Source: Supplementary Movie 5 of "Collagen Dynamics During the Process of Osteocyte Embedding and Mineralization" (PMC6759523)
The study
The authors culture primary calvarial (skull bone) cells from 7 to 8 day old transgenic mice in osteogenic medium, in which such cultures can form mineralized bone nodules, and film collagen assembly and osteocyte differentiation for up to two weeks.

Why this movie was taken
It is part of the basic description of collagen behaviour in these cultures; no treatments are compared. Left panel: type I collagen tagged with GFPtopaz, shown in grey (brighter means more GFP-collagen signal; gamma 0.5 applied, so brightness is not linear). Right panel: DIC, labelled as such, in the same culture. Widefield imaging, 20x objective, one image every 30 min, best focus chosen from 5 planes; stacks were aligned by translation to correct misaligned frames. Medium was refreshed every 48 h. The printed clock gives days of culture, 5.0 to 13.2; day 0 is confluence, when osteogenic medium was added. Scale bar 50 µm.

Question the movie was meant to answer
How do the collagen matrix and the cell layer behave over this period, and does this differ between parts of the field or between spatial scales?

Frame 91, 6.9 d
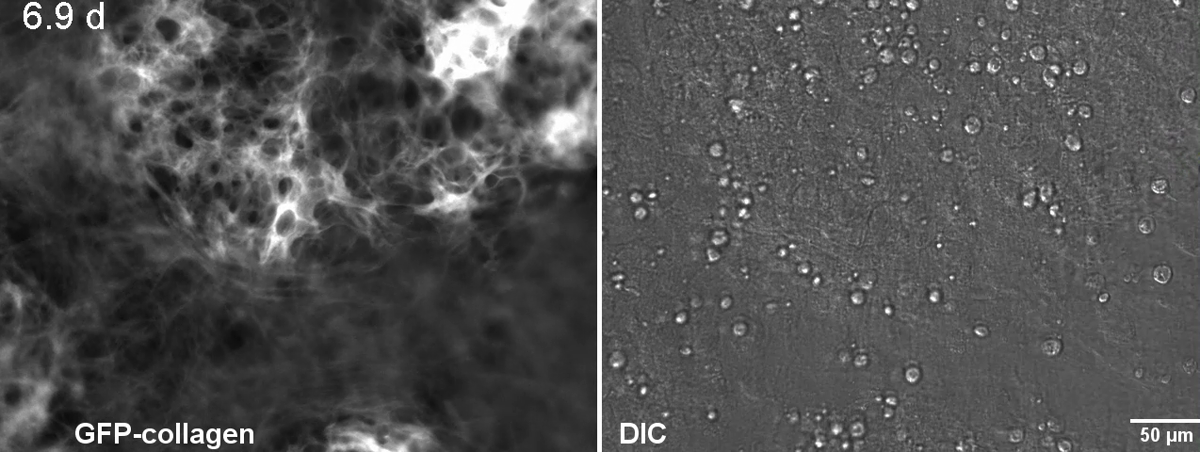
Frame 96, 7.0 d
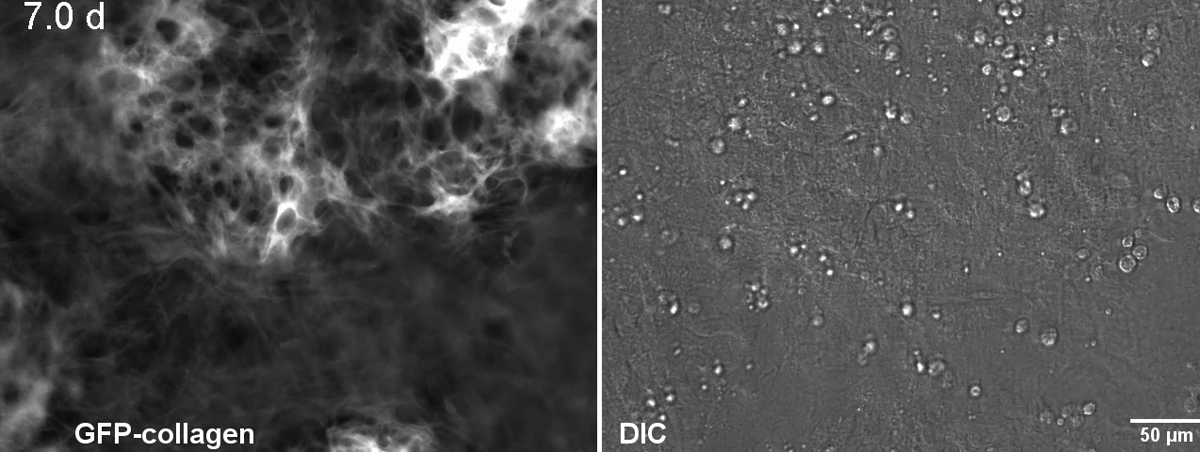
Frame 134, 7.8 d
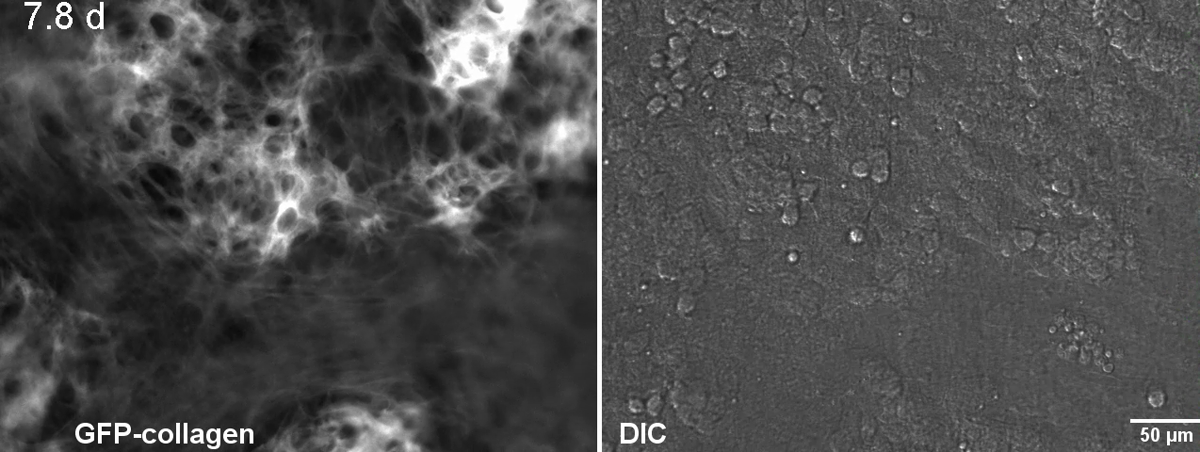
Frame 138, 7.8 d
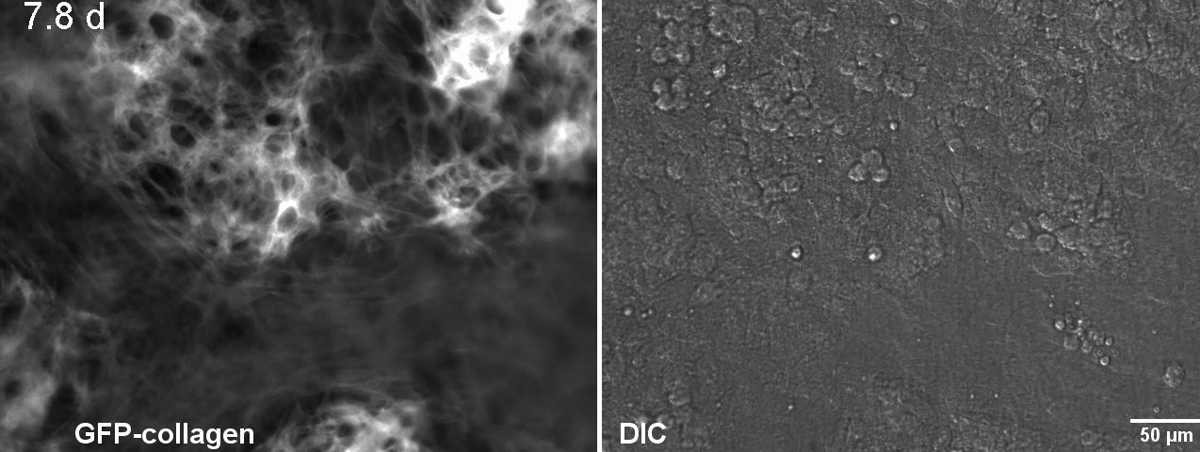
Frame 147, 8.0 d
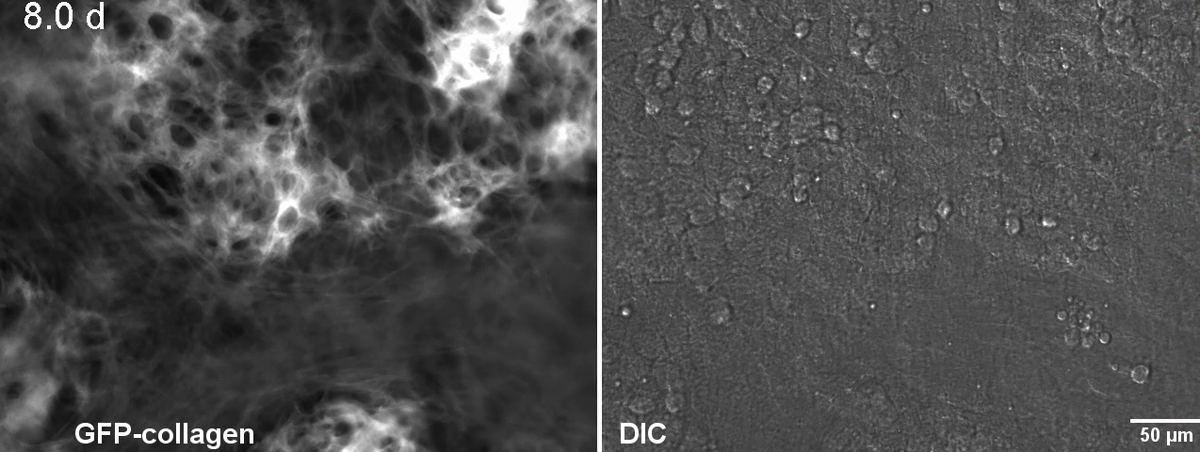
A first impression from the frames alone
Matrix patches draw together and part with a roughly two-day rhythm that follows abrupt resets of the loose cells. By the distances in my notes, the lowest mesh approaches the main patch by nearly 20 µm (7.1-8.0 d), withdraws about 9 µm, approaches 12 µm (to 10.1 d), withdraws 7 µm, approaches 7 µm (to 12.1 d) and withdraws again. Its gap pattern travels with it, so this is carried matrix and not edge growth. Each approach begins within hours of an abrupt redistribution of loose cells (near 6.9, 8.9 and 11.0 d), spaced like the 48 h feeding. Fresh medium may therefore trigger layer contraction that relaxes as the medium ages. The background does not predict a tissue-scale oscillation. Temperature or osmotic shock at feeding, or swelling, could also cause it.

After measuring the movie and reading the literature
Bone-forming patches move back and forth between feedings
In one bone-cell culture field, the sparse tissue between collagen patches shortened and lengthened three times over about six days, starting to shorten near three of four medium changes, but two other fields did not show the same rhythm and a role of feeding was not tested.

What the data cannot decide comes first. No feeding shift, mock exchange or inhibitor was filmed, feeding times are not logged, the phase test was not significant, and 0 of 2 independent fields repeat the pattern. The cause is therefore untested.

The motion itself is real in this one field. Followed as a textured object, the lowest collagen mesh approaches the main nodule by about 19 µm after day 7, parts by 6, approaches by 7, parts by 5, approaches by 6 and is parting by 9 when the film ends: three cycles. One pair of landmarks fits 48 h, two fit 54 h, and a fourth fits neither. The DIC panel, tracked separately over the same intervals, agrees in sign in six of six, so cells and matrix move together.

The deformation has a location. After frame 115 the upper nodule is almost rigid, whereas the sparse zone alternately shortens and lengthens by roughly 6-11 percentage points after a first compression of about 20. Translation registration cannot create relative displacement, and magnification would have strained the nodule as well. The bottom patch is somewhat sharper when parted, so part of its motion may be out of plane. Stiff collagen islands joined by a compliant, contractile sheet is the simplest picture, but force was not measured.

Brightness steps at frames 91, 187, 287 and 380-381 match the 48 h schedule in the Methods. Near 3 of these 4 the gap switches from stretching to shortening, from about the mark itself to 6.5 h later depending on the landmark. The fourth is followed by eight hours of further parting. Extension of the gap also begins about 8 h before the first mark. Serum-restimulated keratinocyte sheets, the nearest known case that I opened, show a tension burst that decays over more than 20 h, with displacement from 5-8 h, so a serum-driven contractile pulse is plausible, at about 40%.

Elsewhere the picture differs. In Movie 1 the nodule expands after early feeds and then stiffens; in Movie 7 the strain is not feed-locked. Movie 14 is the same field. The mesh lies at the frame edge, where an unseen neighbour could pull.

The authors already state, with Figure 3A, that the bottom nodule moves up and down, and separately report 48 h fluorescence spikes after medium changes. What remains new is the measured period, the confinement of strain to the gap, and a possible but unproven link between the two.

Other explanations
1) Spontaneous or damped mechanical exchange between nodules, near 48 h by chance. FOR: re-extension starts mid-interval, 54 h fits, fourth feed not followed, no repeat in 2 fields. AGAINST: three reversals near feed marks. About 25%. 2) An unseen neighbour beyond the frame edge, or nodule swelling, pulls or pushes the lower mesh, possibly feed-related. FOR: the mesh is cut by the frame edge; the upper nodule shrinks before and expands after frame 91; Movie 1's nodule does so at its first two marks. AGAINST: the upper nodule is rigid in later cycles. About 22%. 3) Temperature, osmotic or handling shock at feeding. FOR: same timing. AGAINST: a smooth ramp of about 24 h with no comparable step at the exchange; a shock that triggers slow contraction stays possible. About 10%. 4) Artefact of registration, focus, tilt or magnification. FOR: the bottom patch is somewhat sharper when parted and blurrier when close, so an out-of-plane part of its motion is possible. AGAINST: relative distance is immune to translation; magnification would strain the upper nodule; the main patch's sharpness does not cycle; DIC agrees. About 3%. Pure edge growth is excluded: the gap pattern travels as a unit.

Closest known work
PMC6759523 (source, opened): same up-and-down motion, and a separate 48 h feeding effect on fluorescence; the two are not joined. PMC9371707 (passages opened) is nearest outside: serum restimulation of quiescent confluent keratinocytes gives a contractile burst, peaking at 10-30 min and decaying over more than 20 h, with sheet displacement from 5-8 h; differs in cell type, one stimulus, no nodules, no repeated return. PMC1318462 (title/abstract only): serum augments fibroblast contraction of floating collagen gels. PMC6235569 (title/abstract only): oscillatory epithelial displacement after shear needs actomyosin. Left as new: the measured 48-54 h period in one field, strain confined to the collagen-poor zone, and the possible link to feeding.

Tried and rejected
First tracking script gave no output, rerun in parts. A 6-frame sawtooth in the tracks is a tracker artefact and was smoothed. Registration and magnification tested and rejected as the cause. Focus: I first wrote that sharpness does not cycle with distance; that holds for the main patch, but the bottom patch's sharpness does vary with position, so the statement is corrected. Circular-shift test not significant and weak by design. Whole-field strain in other movies gave no consistent sign: Movie 1 exx rank 0.02, area 0.06, eyy 0.25, with expansion after feeds; Movie 7 ranks 0.31-0.69. All 40 calls are used, so no further test or figure could be added.

